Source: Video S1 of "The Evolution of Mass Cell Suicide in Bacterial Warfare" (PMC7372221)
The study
Some E. coli strains carry plasmids encoding protein toxins called colicins. The authors expose colicin-producing cells to a DNA-damaging colicin from another strain, and follow the response and fate of individual cells by fluorescence microscopy.

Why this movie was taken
It is part of the basic test of a two-colour assay on single cells. The cells are E. coli BZB1011 carrying the colicin E2 plasmid (toxin, immunity and lysis genes) and a reporter plasmid, pUA66-PcolE2::gfp. They sit on an LB agarose pad at 37°C, treated with a 1% dilution of sterile supernatant from a colicin E8-producing strain. Phase contrast (grey), GFP (green) and propidium iodide (magenta) are overlaid in one panel. GFP reports activation of the colicin E2 promoter; propidium iodide binds DNA and enters only cells with a compromised membrane. Frames are 5 min apart; the printed clock (h:min) runs from 00:00 to 01:35, although the caption says 85 min. Scale bar 5 µm.

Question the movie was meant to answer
What do the two fluorescence signals do in individual cells after exposure to the foreign toxin, when, and in which cells?

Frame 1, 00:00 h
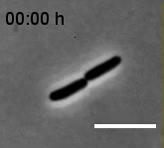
These two E. coli sisters carry a colicin E2 operon that, in other work, is held off by the LexA repressor. DNA damage loads RecA onto single-stranded DNA, RecA triggers LexA self-cleavage, and the SOS response opens the promoter. The cell then makes colicin E2, a DNase, bound to its immunity protein. A lysis protein, made later and in smaller amounts, breaches the envelope to release the toxin, killing the producer. The experiment supplies the damage from outside: colicin E8, also a DNase, is known to enter through the BtuB receptor and the Tol system, and E2 immunity should protect poorly against it. GFP reports promoter activity, not toxin itself, and lags it by the time needed for translation and chromophore maturation. Propidium iodide reports loss of the membrane barrier.

At the start, both cells are uninduced and intact: neither shows detectable GFP or propidium iodide, and both are dense and dark in phase, as expected of cells retaining their cytoplasm. They lie pole to pole, each about 3 µm long, with a deep constriction between them, so they have just divided or are finishing. Any DNA damage already begun would be invisible here.

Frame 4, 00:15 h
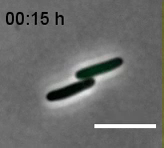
One sister has switched on its colicin E2 promoter before the other. GFP is undetectable at 00:05, faint throughout this cell's cytoplasm at 00:10 and roughly twice as strong at 00:15, spread evenly as a soluble protein should be; the other cell shows at most a trace. Because GFP must be translated and mature before it fluoresces, the promoter probably opened within the first minutes of the movie, or before it began if the toxin was already acting. Sisters share genotype and surroundings, so the lead probably reflects chance differences in toxin entry, DNA damage or LexA loss. Colicin promoters also fire in a few untreated cells in other work (PMC2994835), and this movie alone cannot exclude that.

Both cells keep growing at the same pace, from a little over 3 µm to about 4 µm, stay dense in phase and show no propidium iodide inside. Their new poles slide past each other between 00:05 and 00:10, so division is complete. Promoter activation therefore begins in a growing cell with an intact membrane.

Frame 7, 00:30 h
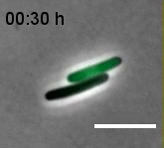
The induced sister is now expressing strongly from the colicin E2 promoter: its GFP rises at every step from 15 to 30 min, so new reporter is maturing faster than growth dilutes it. That sustained rise fits continuing LexA loss under unrepaired DNA damage. Colicin E2 is presumably accumulating in parallel, but GFP does not measure it. Propidium iodide stays absent, so the membrane still holds and lysis protein has not yet breached it.

The other sister remains almost dark. Its faint signal lies mostly where it flanks the bright cell, so it may be stray light and not expression.

Growth is diverging too: the dim cell lengthens from about 4.1 to 5.4 µm, the induced one from about 4.0 to 4.7 µm, and neither shows a constriction. Damage or the expression burden probably slows the induced cell. From 00:25 its middle turns paler in phase while GFP stays smooth across it, so the cytoplasm there has become optically thinner. A nucleoid gathered at midcell, as other DNA-damaged E. coli show (PMC12462666), is one guess; DNA is not labelled here.

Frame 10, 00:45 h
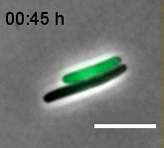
The two sisters have now clearly parted ways: one invests in colicin-promoter expression, the other in growth. GFP keeps climbing in the induced cell, so the promoter is probably still open, although maturation of GFP already made also contributes. That cell has nearly stopped elongating (about 4.7 to 5.1 µm), as DNA damage or the load of plasmid-driven expression might cause. Propidium iodide is still absent, so some 35 min after GFP first appeared its membrane still holds, consistent with lysis protein acting late.

The dim cell lengthens from about 5.4 to 7.2 µm, and its pole overtakes its sister's. Its weak signal stays beside the bright neighbour while its far end remains dark; cytoplasmic GFP would spread throughout, which strengthens the stray-light reading. It has more than doubled in length without visible constriction. Mild SOS could be delaying division through SulA without opening the colicin promoter, but this is a guess, and a long normal cycle is possible.

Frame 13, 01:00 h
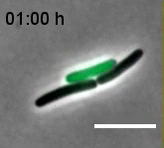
The induced sister is probably losing turgor, the first sign that its envelope is failing. After holding at about 5.1 µm until 00:50, it shortens to about 4.6 µm by 00:55 and 4.3 µm by 01:00, as a stretched wall would when internal pressure falls. Lysis protein, known to activate an outer-membrane phospholipase, is the likely cause but is not seen. GFP is brightest at 00:55, when shrinkage should help to concentrate it, and then total GFP falls by nearly 40% by 01:00. The cell stays dark in phase, so GFP itself has probably begun to leak; a dimmer exposure cannot be excluded from one frame. One pole carries a weak tint that stands out above the noise of earlier frames and may be the first propidium iodide entering there, but it is too small to be sure.

The uninduced sister septates by 00:50, and its daughters separate and together reach about 9.7 µm, keeping a doubling time near 35 min. That argues against a lasting SulA block. The daughter end that grows away from the induced cell turns dark, further supporting stray light.

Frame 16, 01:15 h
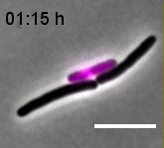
The induced sister has died: its inner membrane opens fully between 01:00 and 01:05. Within those five minutes the remaining GFP disappears and propidium iodide fills the cell, so proteins of about 27 kDa can escape while dye enters. Bleaching would not explain so abrupt a loss, and it makes a leak the likelier reading of the earlier GFP fall. Yet the body is still dark in phase, so most of its mass stays inside at first; osmotically shocked E. coli can likewise lose GFP while keeping ribosomes and larger proteins (PMC3869158). Colicin E2 may leave in the same event, as lysis-protein action would allow, but nothing here labels it.

Propidium iodide then stays steady, so dye binding was probably near equilibrium by 01:05. It is brightest near midcell, close to where this cell was already pale before death, and the paler cytoplasm accounts for only a small part of that peak; DNA is probably concentrated there. The corpse keeps its rod shape at about 4 µm, so the peptidoglycan wall did not burst.

The uninduced daughters grow on, together from about 9.7 to 12.8 µm, at an unchanged rate. If E2 was released, their immunity protein should protect them. Their tint beside the dead cell switches from GFP to propidium iodide as it does, confirming stray light.

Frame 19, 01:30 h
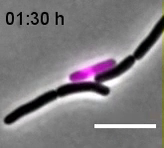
The uninduced lineage completes another normal division cycle beside its dead sister, so any damage from colicin E8 in these cells stays below what would stop growth or visibly open the E2 promoter. One daughter constricts at midcell by 01:20 and separates by 01:25; the other separates by 01:30. This comes 30 to 40 min after the previous septation and matches their roughly 35 min doubling time, which argues further against a lasting SulA block. The four granddaughters total at least 17 µm, with one leaving the field, and none shows its own GFP or propidium iodide. At this low dose they may have taken up little E8, repaired its cuts, or not yet responded: under mild DNA damage, colicin E2 cells switch on over hours (PMC4353708). If E2 was released, their growth fits protection by immunity protein, although E2 may simply have diffused away.

As they elongate, the abutting inner poles slide past each other and one cell bends away, as mechanical crowding would cause.

The dead cell keeps its rod shape and a steady propidium iodide level, so its wall still encloses dye-accessible DNA 25 min after its membrane failed. Its body meanwhile turns paler in phase while its living neighbours stay equally dark, so more of its cytoplasm is probably draining out behind the first loss of GFP.

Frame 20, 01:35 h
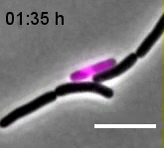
The uninduced lineage simply keeps growing. The two granddaughters lying fully in view each lengthen by about 10% in five minutes (for example, about 3.9 to 4.3 µm), as a 35 min doubling time predicts, and a third grows by at least 8% as it reaches the field's edge. None constricts yet or shows its own GFP. Propidium iodide tint appears only on the parts beside the dead cell, so their membranes appear intact. Elongation slides the inner poles farther past each other and keeps one cell bowed, probably because it is pinned between its sister and its neighbours.

The dead cell neither grows nor recovers GFP. Its propidium iodide is essentially steady 30 min after entry, so DNA and wall remain together, while the body stays pale in phase and has shrunk slightly since it died, as a pressureless, leaking shell would.

In the induced cell, then, visible GFP preceded clear propidium iodide entry by about 50-60 min, and promoter opening by somewhat longer. The last GFP vanished as dye entered. That order fits delayed lysis-mediated release, but one cell without an untreated control cannot show that E8 triggered it.

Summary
DNA damage activates RecA, LexA cleaves itself, and the colicin E2 promoter opens. The producer makes colicin with its immunity protein, and later lysis protein, which kills the cell as it releases toxin (PMC5157957). This circuitry is known from other work; the movie shows promoter activity and membrane failure.

Two intact, uninduced sisters finish dividing by 00:10. One switches on the promoter: GFP is faint at 00:10, strong by 00:30 and peaks at 00:55. Its elongation slows, stops near 5.1 µm by 00:50, and the cell shortens to 4.3 µm by 01:00, probably losing turgor, as GFP falls by nearly 40%. By 01:05 its membrane has opened: the remaining GFP is gone and propidium iodide fills the cell. The dye stays until 01:35 inside a rod-shaped wall, while the body, still dense at 01:05, slowly pales in phase, probably by losing more cytoplasm.

The other sister never visibly induces. It doubles about every 35 min, septates by 00:50, and yields four granddaughters by 01:30. Faint tints beside the induced cell are its stray light: they switch from GFP to propidium iodide when it does.

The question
The movie answers the question clearly for the order of signals in one cell, but only partly for the response to foreign toxin. In the induced sister, GFP appears at about 00:10 and rises without propidium iodide (00:30); at 01:00 GFP is still high, though below its peak. By 01:05 GFP is gone and propidium iodide has entered, as 01:15 and 01:35 still show. Visible GFP thus precedes clear dye entry by 50-60 min. The sister's lineage shows neither signal of its own and keeps dividing. With one responder and no untreated control, the movie cannot show that colicin E8 was the trigger, nor that E2 was released. Companion recordings help: in a field of colicin E2 producers exposed to E8, most cells gain GFP and then propidium iodide within about 90 min, whereas wild-type cells unable to self-lyse, at this 1% dose, gain GFP but no dye for nearly 4 h. Membrane failure therefore probably needs the colicin plasmid's lysis function, not E8 damage alone.

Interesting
1. Sisters with the same plasmids and surroundings take opposite fates. Chance differences in toxin entry, DNA damage or LexA level could decide this, or the dim lineage may only be late, since mild DNA damage spreads E2 induction over hours (PMC4353708). The difference is certain, its cause unknown. Tracking many sister pairs across E8 doses, with an SOS reporter and untreated controls, would separate uneven damage from uneven promoter response.

2. The induced cell shortens by about 15% between 00:50 and 01:00 and loses GFP before clear propidium iodide entry. A weak tint at one pole at 01:00 may be the first dye. Lysis protein may first open small leaks. I am fairly confident of the shortening, less of turgor loss, and unsure of the polar start. Imaging every 10-20 s with a membrane-potential dye, in wild type and a lysis-gene mutant, would test it.

3. The corpse loses GFP at once but its phase density only slowly, and retains propidium iodide for 30 min, brightest near midcell, where phase contributes little. Small proteins may escape first, as in osmotically shocked E. coli (PMC3869158), while DNA stays trapped. The midcell pallor seen from 00:25 suggests the nucleoid had gathered there before death, as under other DNA damage (PMC12462666); this is a guess. A labelled nucleoid protein and separate channels would resolve it.

